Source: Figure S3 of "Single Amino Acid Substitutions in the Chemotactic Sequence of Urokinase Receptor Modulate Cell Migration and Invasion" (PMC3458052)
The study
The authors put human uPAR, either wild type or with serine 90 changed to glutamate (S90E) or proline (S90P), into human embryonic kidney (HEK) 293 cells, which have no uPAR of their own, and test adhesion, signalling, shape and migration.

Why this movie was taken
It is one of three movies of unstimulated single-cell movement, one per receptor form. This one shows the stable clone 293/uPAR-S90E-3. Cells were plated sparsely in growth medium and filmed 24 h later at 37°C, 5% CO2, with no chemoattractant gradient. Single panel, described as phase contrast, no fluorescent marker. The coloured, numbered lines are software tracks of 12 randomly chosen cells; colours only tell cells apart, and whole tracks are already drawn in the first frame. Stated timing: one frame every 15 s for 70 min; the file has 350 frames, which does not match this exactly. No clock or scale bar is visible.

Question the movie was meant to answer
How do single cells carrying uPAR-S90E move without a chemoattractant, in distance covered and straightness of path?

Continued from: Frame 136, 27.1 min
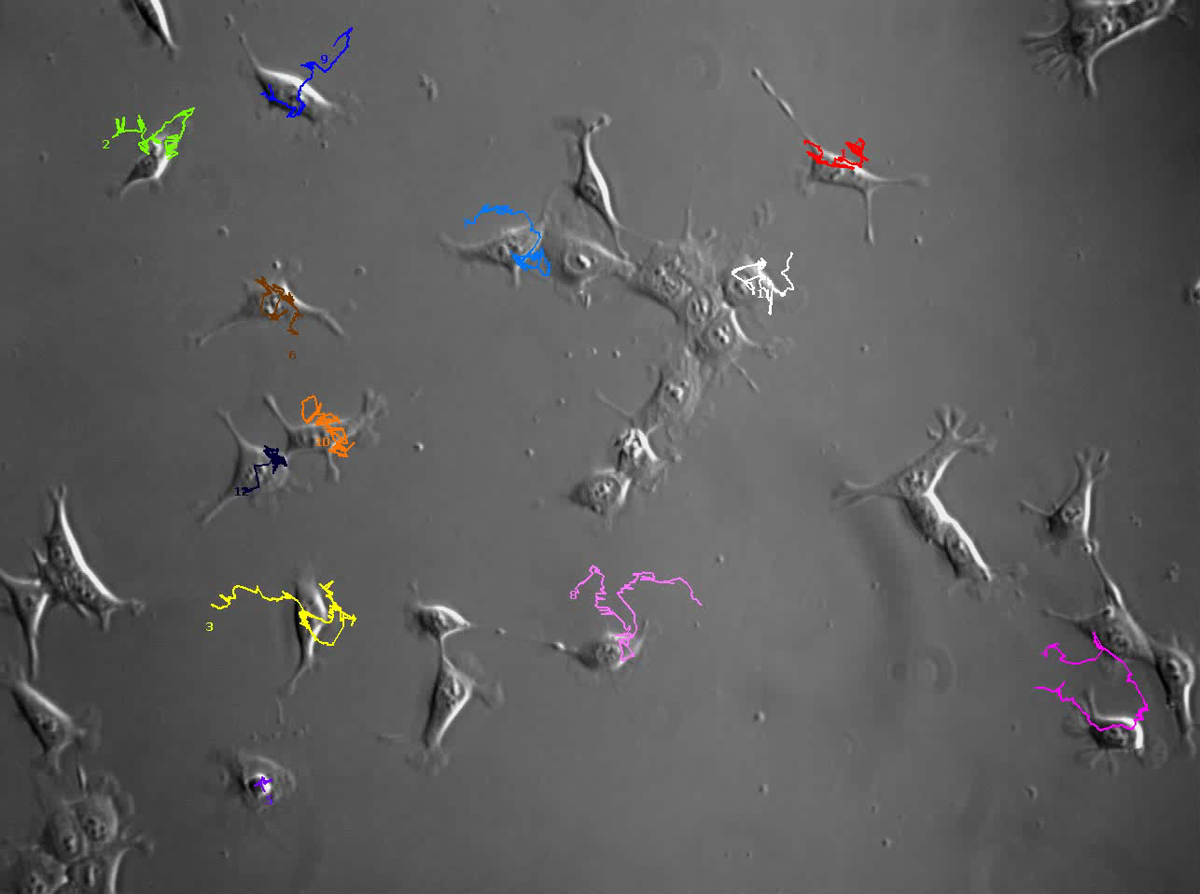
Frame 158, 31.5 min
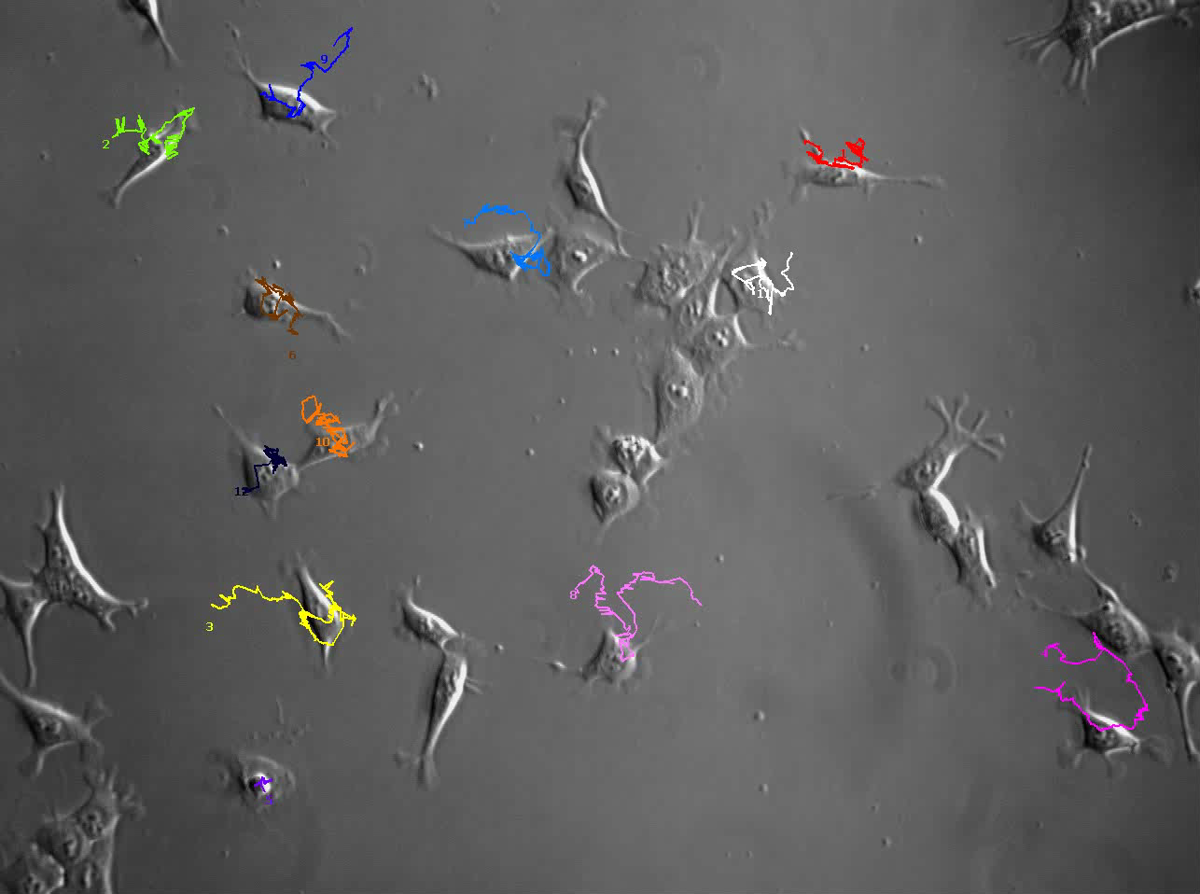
Attachments that held for many minutes give way in several cells, but release moves only some of them. Cell 3 keeps advancing sideways as its anchored rear lets go: the lower tail shortens markedly from about 28.5 min and the cell narrows into a spindle beyond its old position. The isolated cell at upper right keeps its beaded tail until about 28.5 min, then draws it in over roughly 3 min while its opposite process lengthens, yet its body barely shifts. Myosin tension probably frees both tails; net travel likely depends on whether the other adhesions let the body follow.

Cell 6 loses one side process, leaving the other as its main extension. Cell 8 loses its taper toward the pair and re-spreads, and the pair's upper cell elongates the opposite way, consistent with relaxed tension, although the beads of their strand still hang in line between them.

In the right-hand cluster, the upper cell narrows its fan to a spike as its tether thins; the tracked cell flattens from compact to elongated. Cell 5 stays put.

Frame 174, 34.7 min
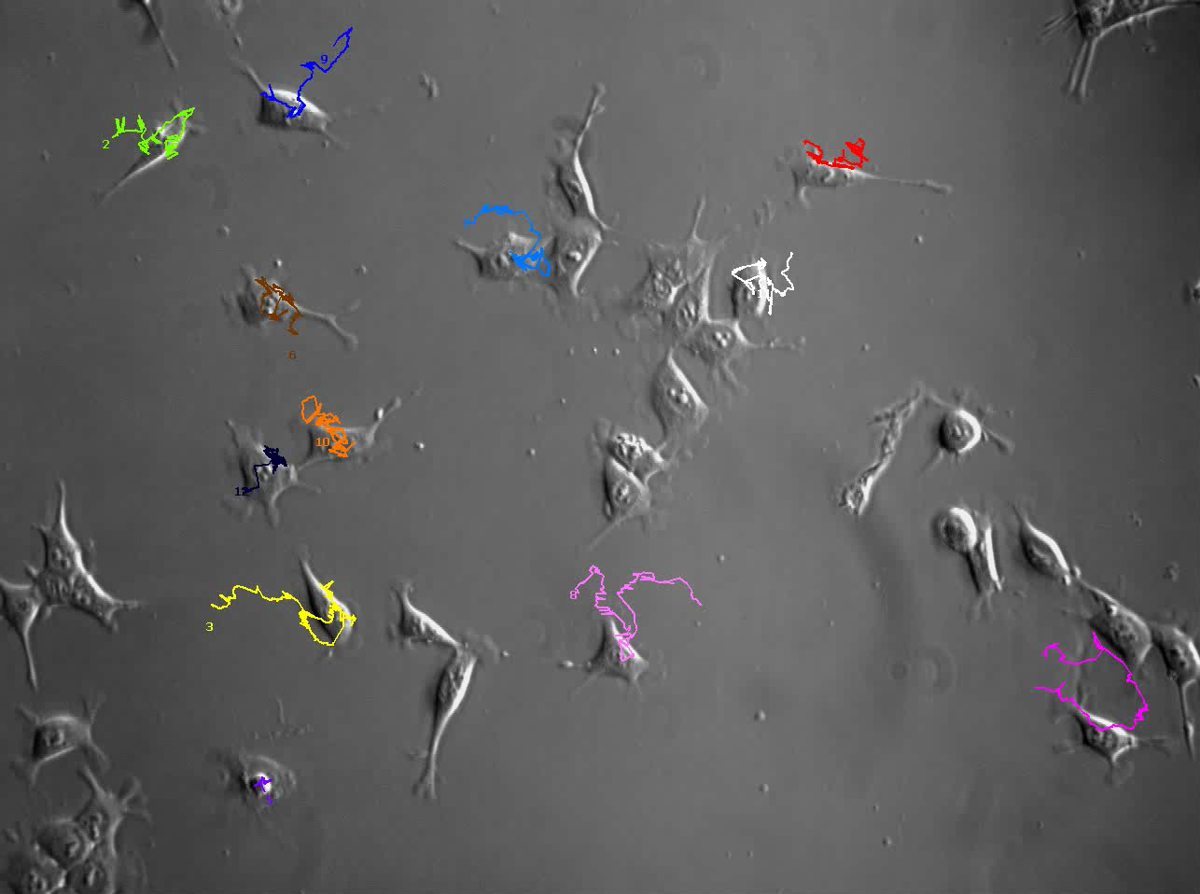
The three-cell group now breaks contact between its upper and middle cells, and both round up at once. Their junction narrows to a neck by about 32.5 min and snaps between 33.1 and 33.3 min, when the two bodies recoil within a single frame to leave a gap nearly as wide as a nucleus. So fast a recoil implies stored tension, probably cortical actomyosin pulling on the junction until cadherin-type contacts failed. The upper cell then keeps only a few finger-like remnants of its fan. These could be sister cells parting late, but no division was seen here. The textured elongated body beside the upper cell arrives abruptly after 34.1 min, so it is probably drifting material rather than a protrusion.

In the right-hand cluster, the upper cell snaps in its spike by 32.5 min, becoming lens-shaped but staying tethered to its neighbour. A far-left cell likewise loses its tail and compacts near its old site. Both released without much travel, supporting the idea that remaining attachments limit displacement.

The chain's lowest cell extends a fine new process outward. Cell 8 stays in place while narrowing, and cell 5 is unchanged.

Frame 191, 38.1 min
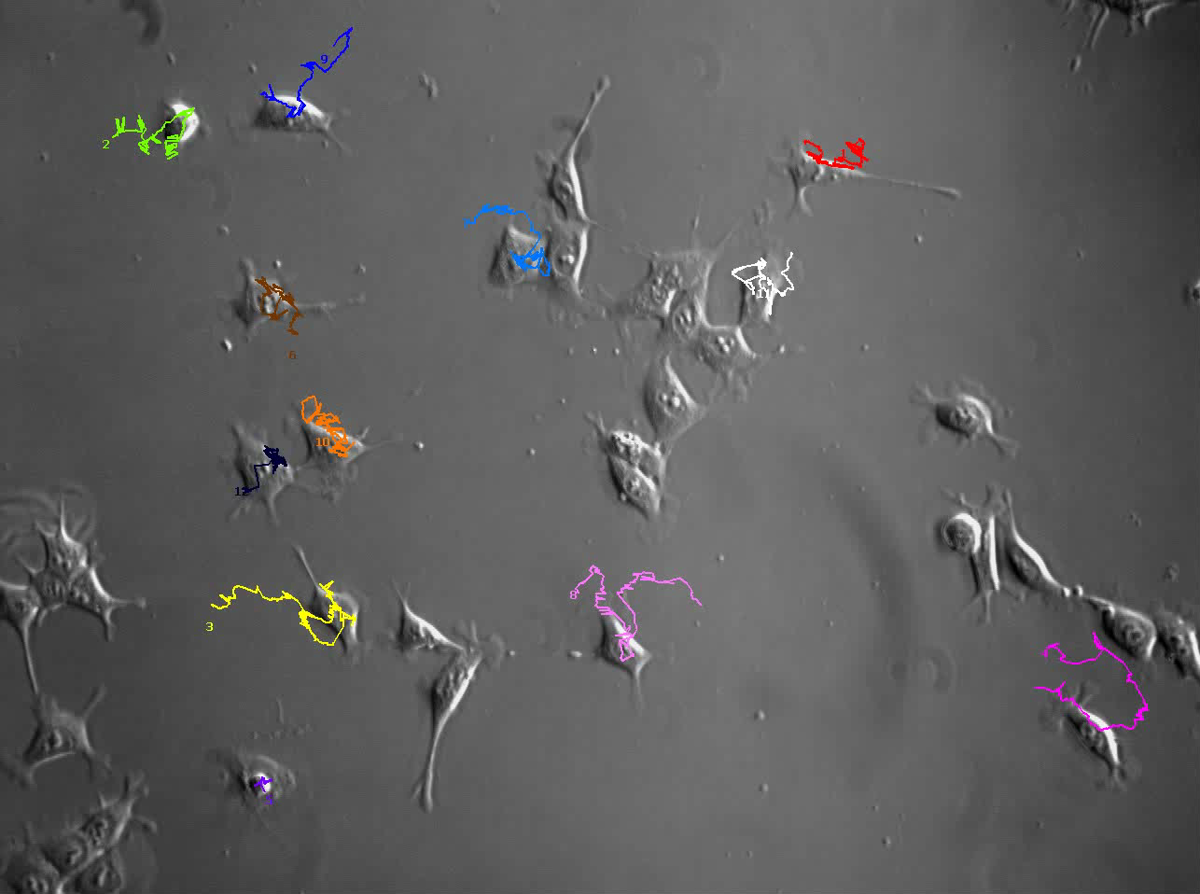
Cells freed in the last interval now re-spread, showing that loss of contact leaves their protrusive machinery intact. The three-cell group's upper cell flattens from a rounded body by about 36.5 min and sends fine processes out on several sides. Actin assembly probably restarts as cortical tension falls, but without a dominant front it hardly travels. Its former middle partner stays round. The elongated body that lay beside the upper cell is elsewhere in the field at 35.3 min and then gone, confirming drifting material.

Cell 2 retracts its tail between about 35.9 and 36.9 min, rounding up toward the opposite end, which again couples rear release to a short step. By contrast, the chain's lowest cell withdraws its new process by 36.5 min, and cell 10 its outer one by 38.1 min, with little travel.

In the right-hand cluster, the upper cell grows a new spike away from its neighbour while their tether thins to beads, and the tracked cell stretches into a spindle. Cell 5 stays put.

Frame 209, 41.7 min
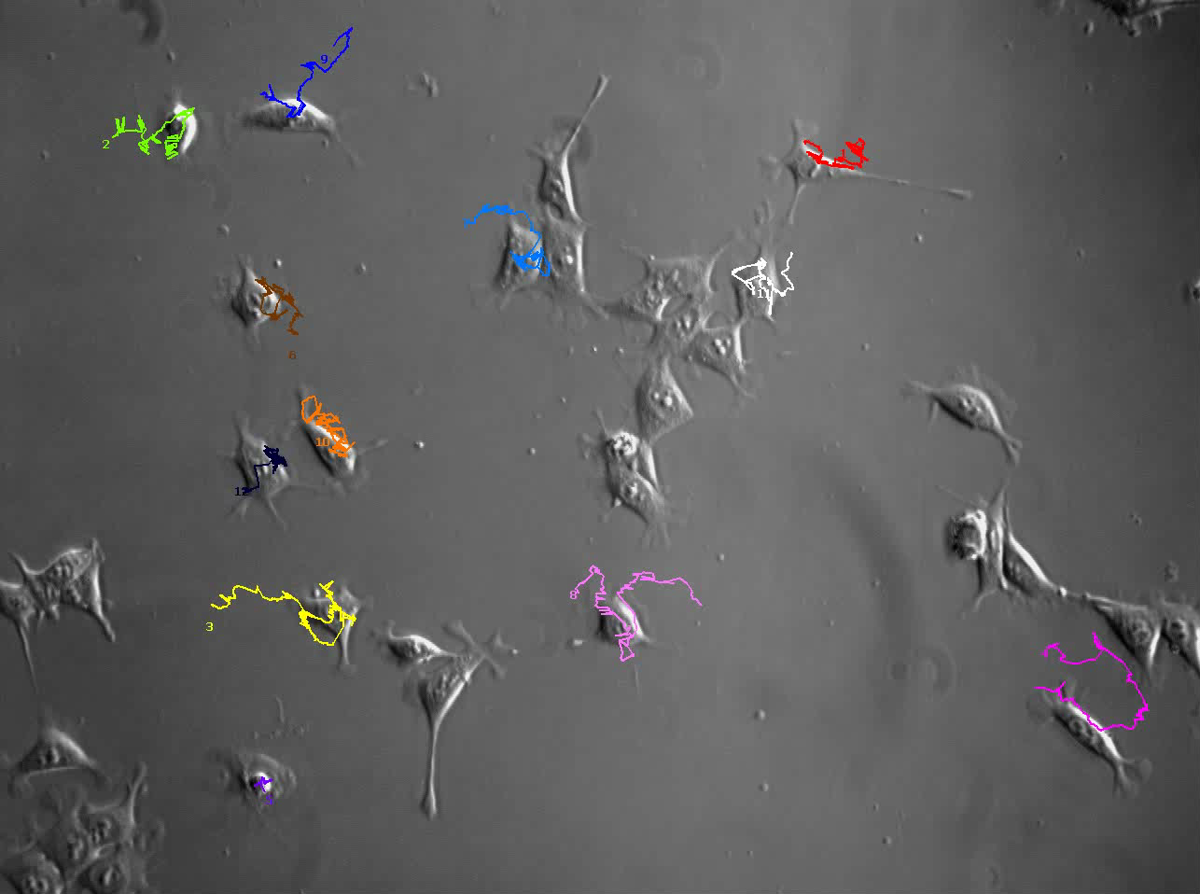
The round cell of the three-cell group, smooth-edged at first, becomes knobbly from about 40 min. This fits membrane blebbing, in which cortical myosin pressure pushes membrane off weakly attached actin. It could be preparing to re-spread, or be in late division or early death; shape alone cannot decide. Beside it, the thin lowest cell and the right-hand cluster's upper cell close the gap between them, so contacts form as well as break. The upper cell's beaded tether persists as its middle neighbour draws a tapered extension into it.

Cell 3 snaps in its long upper process by about 39.3 min, keeping a lower tail, and cell 6 withdraws its side process more gradually while its body shifts slightly away. The pair's upper cell pulls in its spike within about a minute and turns sideways. The three-cell group's upper cell swaps its many fine processes for a two-ended spindle, as does the right-hand tracked cell, but neither travels far. Polarized shape alone therefore does not give persistent movement. Cell 5 stays put.

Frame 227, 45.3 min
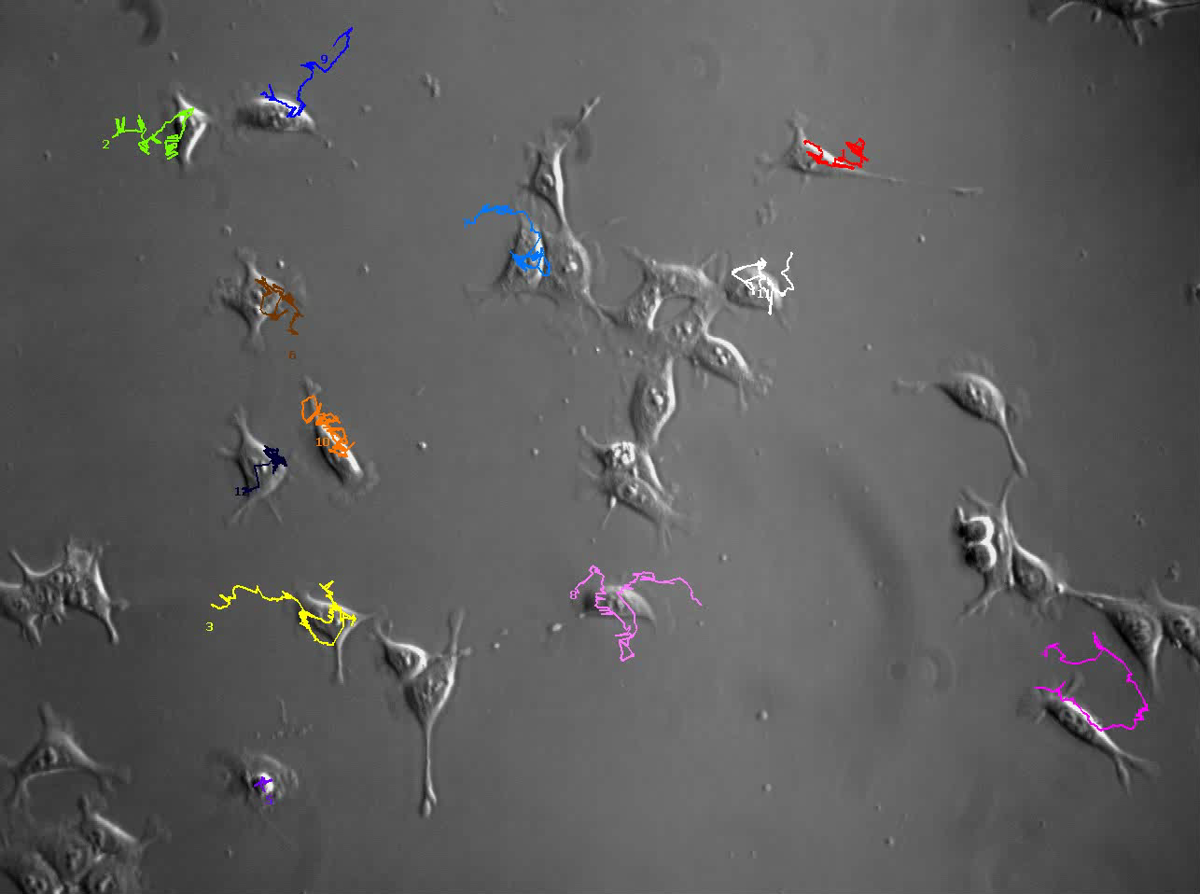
The round cell of the three-cell group divides. Its knobbly body elongates by about 42.9 min, a furrow pinches its middle by 43.5 min, and two rounded lobes, still touching, stand out by 45.3 min. An actomyosin ring activated by RhoA, guided by the spindle, probably drives the furrow; final severing is not visible. The knobbliness I left open therefore probably reflected blebbing around anaphase, and its earlier loss of contact was probably helped by mitotic rounding. Its former partner above keeps a spread shape and extends a tapered process back toward the group, seeming to touch a neighbour's spike by 45.3 min, so the parting was not lasting.

Elsewhere, retraction continues. Cell 11 withdraws its long processes and compacts by 44.7 min with a short sideways shift, while the isolated upper-right cell loses its lower process but keeps its long thin tail. Cell 8 moves a little toward the chain and re-spreads sideways into a broad body, with its beaded strand to the pair trailing after it. Cell 5 stays put.

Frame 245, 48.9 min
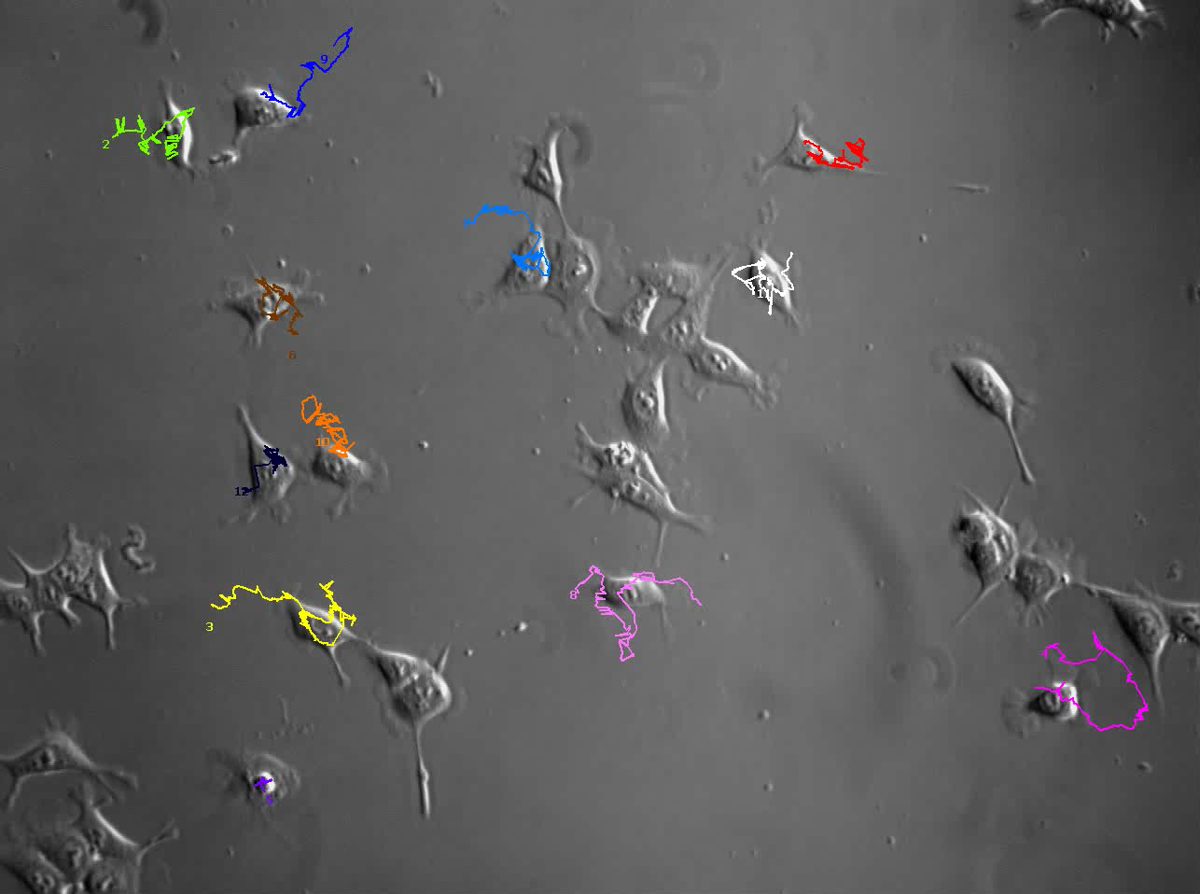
Cell 8's long-lived strand to the pair finally breaks, and its recoil shows that it was under tension. The strand's large bead hangs almost still between the two cells until 48.5 min, then jumps toward the pair about a tenth of the way by the next frame and keeps going. The break is on cell 8's side, and the cell's pointed corner there shortens at the same moment.

Cell 10 and the right-hand cluster's tracked cell both release a tail and take a short step away from it. Cell 10 draws in its upper tail by about 47.7 min, moves toward the opposite end, and flattens with several new protrusions. The right-hand cell loses its forked tail by about 47.1 min, then rounds up toward its other end, where a thin fan remains. Myosin tension probably frees both rears while front adhesions hold.

The new daughters begin to flatten from about 47.1 min, as expected when mitotic cortical tension falls and adhesions re-form. The cell above withdraws its outward process, and its apparent contact with the group is no longer evident.

The isolated upper-right cell's tail now has a gap, leaving its far end behind; the fibre probably broke before its tip adhesion released. The pair pulls into one compact mass, while the chain's lowest cell extends a stalk toward cell 8. Cell 5 stays put.

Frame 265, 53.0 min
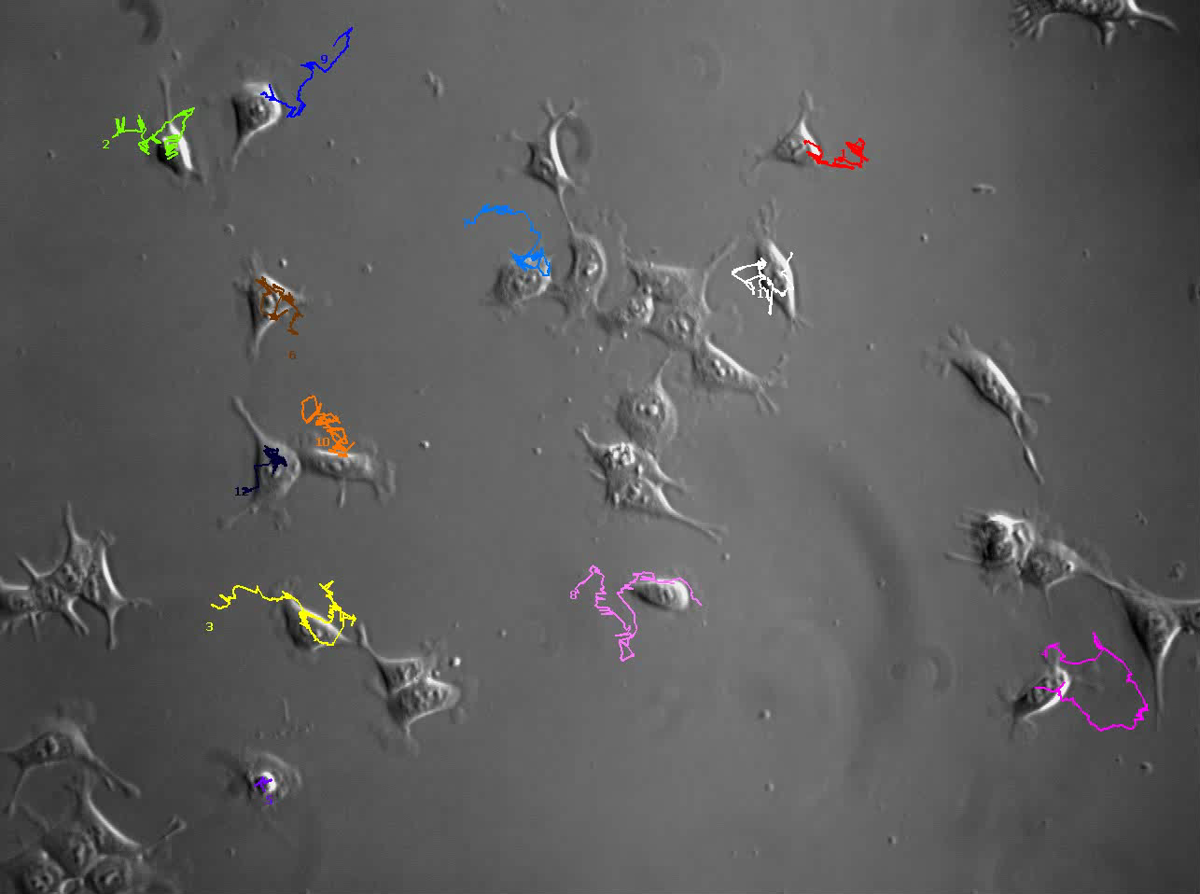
Several cells contract after losing long attachments, and again the payoff in travel differs. The broken strand keeps shortening toward the pair, fast at first and then ever more slowly, as a stretched membrane tether would. On the other side, cell 8 withdraws its lower processes from about 50 min as the stalk from the chain above thins, no longer evident by 51.5 min. Freed from both, it compacts into a smooth, bean-shaped body and shifts sideways, away from the pair, probably as myosin tension gathers in a rear no longer held.

The compact mass beside cell 3 pulls in its long tail mostly between 49.5 and 50.9 min, yet stays near its site, now showing two overlapping bodies. Cell 3 itself drifts slowly back toward where it came from.

The right-hand tracked cell re-spreads into a spindle on a new axis, so rounding probably let it reset polarity. In the group that divided, the process below the daughters is drawn in and the leftmost body becomes compact and spiky, so spreading after division is not steady; the cell above sprouts new processes at both ends.

Cell 10 stretches into contact with cell 12. The isolated upper-right cell pulls in its tail stump, leaving the detached fragment outside, which supports breakage. Cell 5 stays put.

